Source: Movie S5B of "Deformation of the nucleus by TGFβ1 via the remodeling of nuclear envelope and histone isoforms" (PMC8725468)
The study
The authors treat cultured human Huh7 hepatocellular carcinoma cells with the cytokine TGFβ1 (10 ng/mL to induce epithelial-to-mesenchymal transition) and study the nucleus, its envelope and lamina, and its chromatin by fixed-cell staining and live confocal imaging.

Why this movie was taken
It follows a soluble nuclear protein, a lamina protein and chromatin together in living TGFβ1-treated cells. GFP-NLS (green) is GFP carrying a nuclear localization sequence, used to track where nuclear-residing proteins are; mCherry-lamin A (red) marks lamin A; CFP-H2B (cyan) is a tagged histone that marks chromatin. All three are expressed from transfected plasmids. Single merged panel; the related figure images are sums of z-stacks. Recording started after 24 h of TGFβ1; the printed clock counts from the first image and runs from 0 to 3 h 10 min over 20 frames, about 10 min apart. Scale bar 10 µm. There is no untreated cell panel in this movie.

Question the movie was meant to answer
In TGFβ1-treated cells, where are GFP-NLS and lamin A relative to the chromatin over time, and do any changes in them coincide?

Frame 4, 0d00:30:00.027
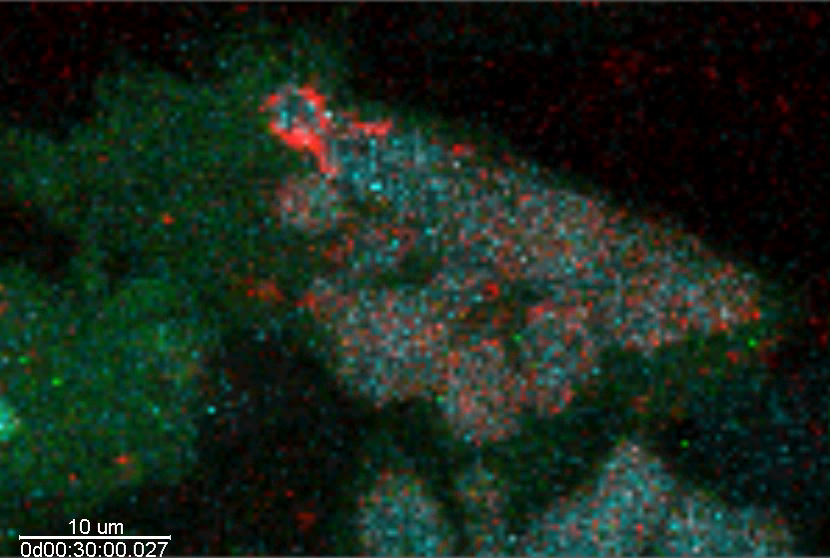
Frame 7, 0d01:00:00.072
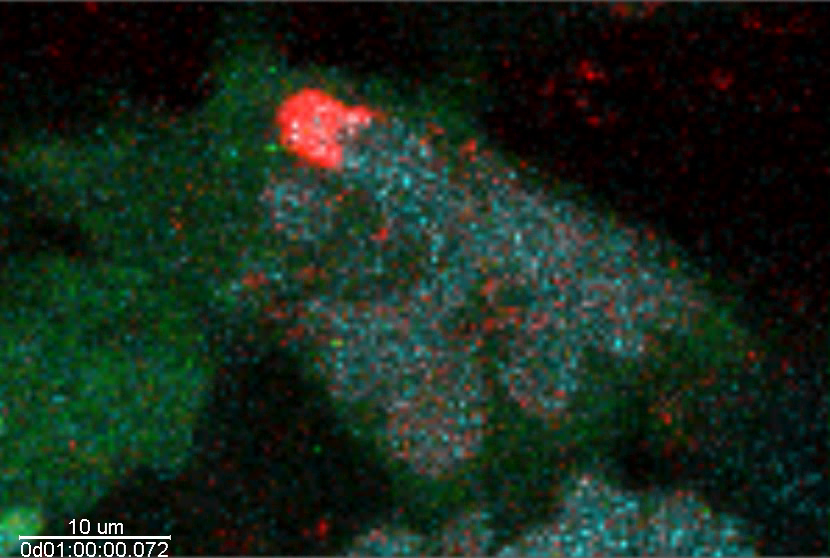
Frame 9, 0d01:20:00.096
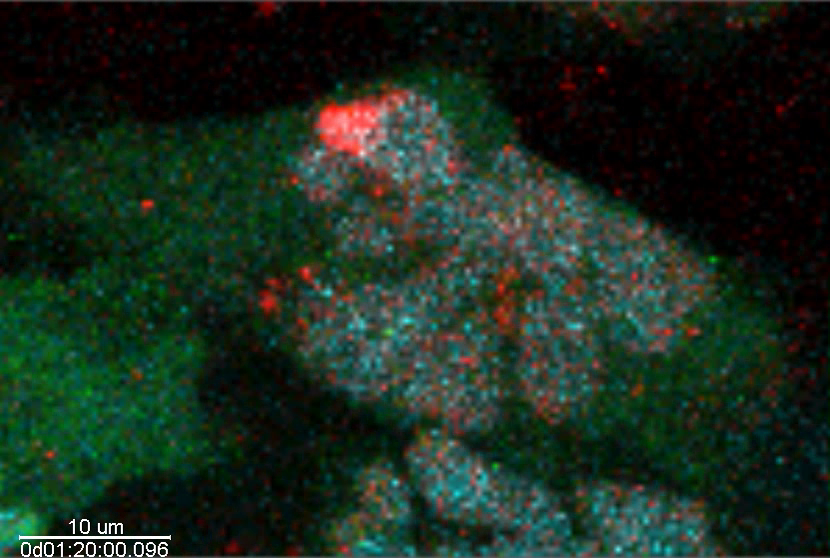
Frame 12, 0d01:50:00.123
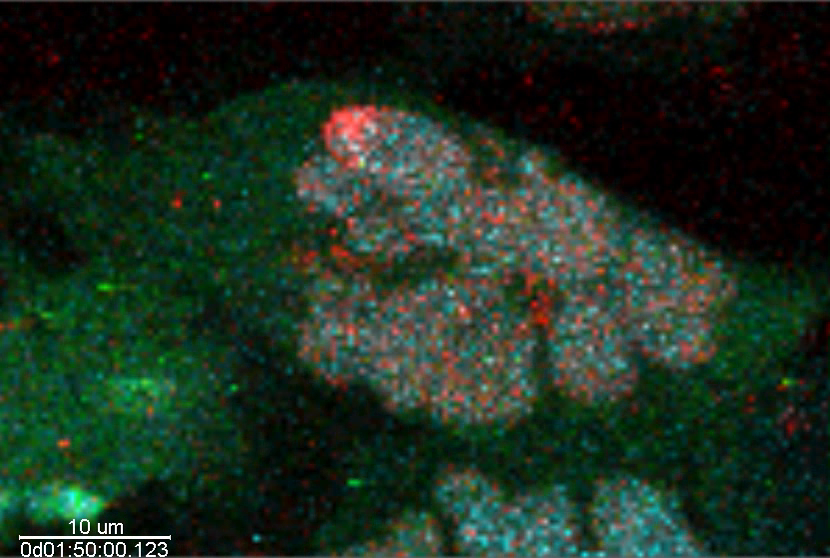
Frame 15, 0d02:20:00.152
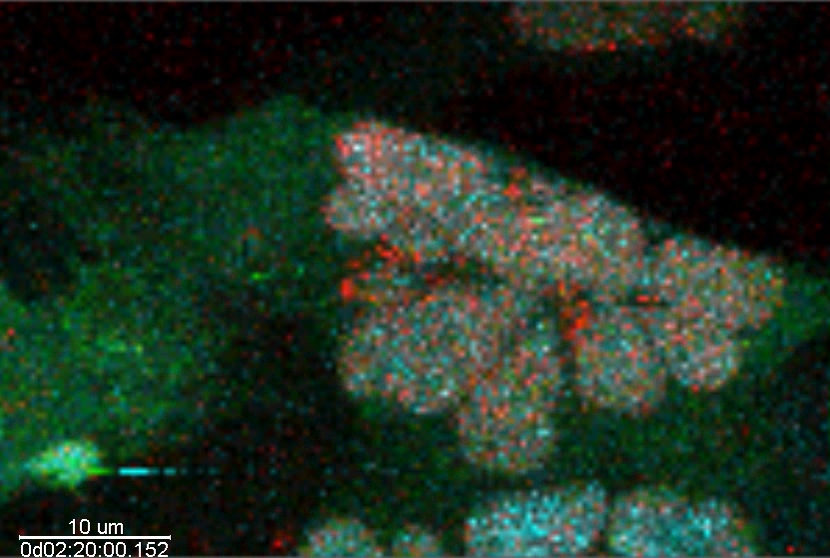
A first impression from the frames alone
The lamin A rupture scar is reversible: it forms in about 20 min and disperses over about 2 h as the chromatin knob is taken back. Lamin A rings an H2B knob at 30 min and covers it by 50-60 min. The patch shrinks from 80 min, becomes a cap and then an arc along the lobe outline by 120-130 min, and loses its last discrete patch by 180-190 min. The lobe ends smooth and H2B-filled, without a knob. In other cells lamin accumulation at ruptures can outlast the leak, so seeing dispersal, spread along the lobe outline and apparent chromatin retraction in one nucleus is informative. The hollow arc suggests that scar lamin joins the lobe's peripheral lamina instead of simply dissolving. Rotation of the knob out of view is not fully excluded in a merged projection.

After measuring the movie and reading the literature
Lamin A patch at nuclear rupture is temporary
When this cancer cell's nucleus leaks, lamin A piles up at one tip within minutes and fades over about two hours as the nucleus refills, which the source paper already describes and plots for this very cell.

What cannot be decided comes first: where the scar's lamin A molecules go. That needs photoconversion and unclipped z-stacks. Two tests also went against the first reading. The hollow arc at 120-130 minutes is not there: ring-to-core ratios are 1.06-1.11, below random places in the nucleus, while real rings in S4A score 6. And the tip is still a little bright in raw red at the end, though not relative to chromatin.

What is seen is solid. Between 20 and 30 minutes the nucleus breaks open: the GFP-NLS nucleus-to-cytoplasm ratio drops from 2.36 to 1.29. Lamin A gathers at the upper-left tip in the same frame, grows to a clipped maximum at about 60-70 minutes and fades to near background by 150-160 minutes, with a weak flicker at 170. GFP-NLS retention is back at 2.37 by 190 minutes. Bleaching is excluded because lamin A elsewhere brightens.

The reversal repeats: 5 of 5 large clusters that could be followed faded, in 3 of 3 recordings. One S4A cluster was still present near the end of the movie, so its fate is unknown.

Lamin A outside the patch falls relative to H2B during the patch, 0.91 to 0.75, and recovers to 1.11. S3 behaves alike. This favours capture from, and return to, the nucleus-wide pool. Two measurements weaken it: a neighbouring nucleus also brightens by about half, and after the S4A ring faded its own lobe stayed dimmer than before rupture, 60 against about 80. Re-import of leaked lamin A is not separable from release.

The chromatin change is better read as the whole lobe deflating and re-inflating. Its width falls from about 100 to about 42 pixels at rupture and is restored at 80 minutes, as the patch begins to shrink. That timing agrees with the first reader, but the neck around the knob is shallow, so a separate knob retraction is not shown.

The source paper already reports the core. It says the clusters redistribute homogeneously and re-integrate while GFP-NLS returns, and that nuclei regress and expand. Fig. 3F shows this cell and Fig. 3G plots its cluster reaching zero at 130 minutes. Elsewhere, lamin A at laser ruptures also peaks and then declines, and blebs can be reabsorbed. The leftover, one knob and a faint residual, is seen in one cell only and is of low interest.

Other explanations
(1) Scar lamin joins the lobe's peripheral lamina (first reader). For: mild raw tip excess to 190 min. Against: no hollow arc; lamin A recovers across the nucleus. About 10%.
(2) Degradation or loss, with new import or general brightening filling the nucleus. For: incomplete local recovery in S4A; neighbour brightening here. Not testable without tagging molecules. About 15% as the main route.
(3) Rotation or focus hides the patch. For: cell and neighbours drift. Against: figure legend says sums of z-stacks; gradual fade, repeated in 5 of 5 clusters. About 4%.
(4) Bleaching or display. Against: red elsewhere rises during the fade. About 1%.
(5) For the shape only: knob pulled back as a distinct chromatin process, versus whole-lobe collapse and re-inflation. The whole lobe narrows at rupture and re-widens at 80 min, just as the patch starts to shrink. This timing agrees with the first reader's 'taken back as it disperses', but the neck is shallow and the whole lobe changes, so re-inflation is preferred, about 70%.

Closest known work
Nearest: PMC8725468 (source, opened): same cell, same reversal, plotted. Left over: the fate of one chromatin knob and a weak residual tip signal.
PMC8909658 (opened, passages): GFP-lamin A at laser ruptures peaks at about 10 min at almost 2-fold, then begins to fall, 'suggestive' of gradual return to normal; it comes from the mobile nucleoplasmic pool. Here ruptures are spontaneous and the peak is near 60-70 min.
PMC9617480 (opened, passages): nucleoplasmic pool supplies A-type lamins at ruptures; lamin A at about 65% of sites at 60-70 min; DNA protrudes there. Full dispersal not found in passages read.
PMC9458464 (opened, passages): lamin A/C leaves a 'scar'; lack of recruitment leads to re-rupture. Its lifetime was not found in passages read.
PMC13761373 (opened, passages): blebs can be reabsorbed in interphase, mean lifetimes 3-4 h or 1-1.5 h in mouse fibroblasts; followed with NLS-GFP, not lamin.

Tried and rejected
Rim-depth profiles in a check used a mask that took in GFP-bleed cytoplasm; set aside. A check gave no output; rerun as a check. Absolute mass balance rejected: the patch is clipped and the neighbour brightens. Centroid-to-tip distance rejected as drift- and mask-dependent. The S3 frame-4 value in a check is whole-lobe texture, not a cluster. In a check the fixed threshold picks up ordinary nuclear texture from 310 min on, so only its 600-900 min part is used (it then stopped at a frame with no segmented nucleus). My earlier statement that the neck vanished before the patch shrank came from pictures; the width profile shows only a shallow neck and re-widening timed with patch shrinkage, so it is withdrawn.

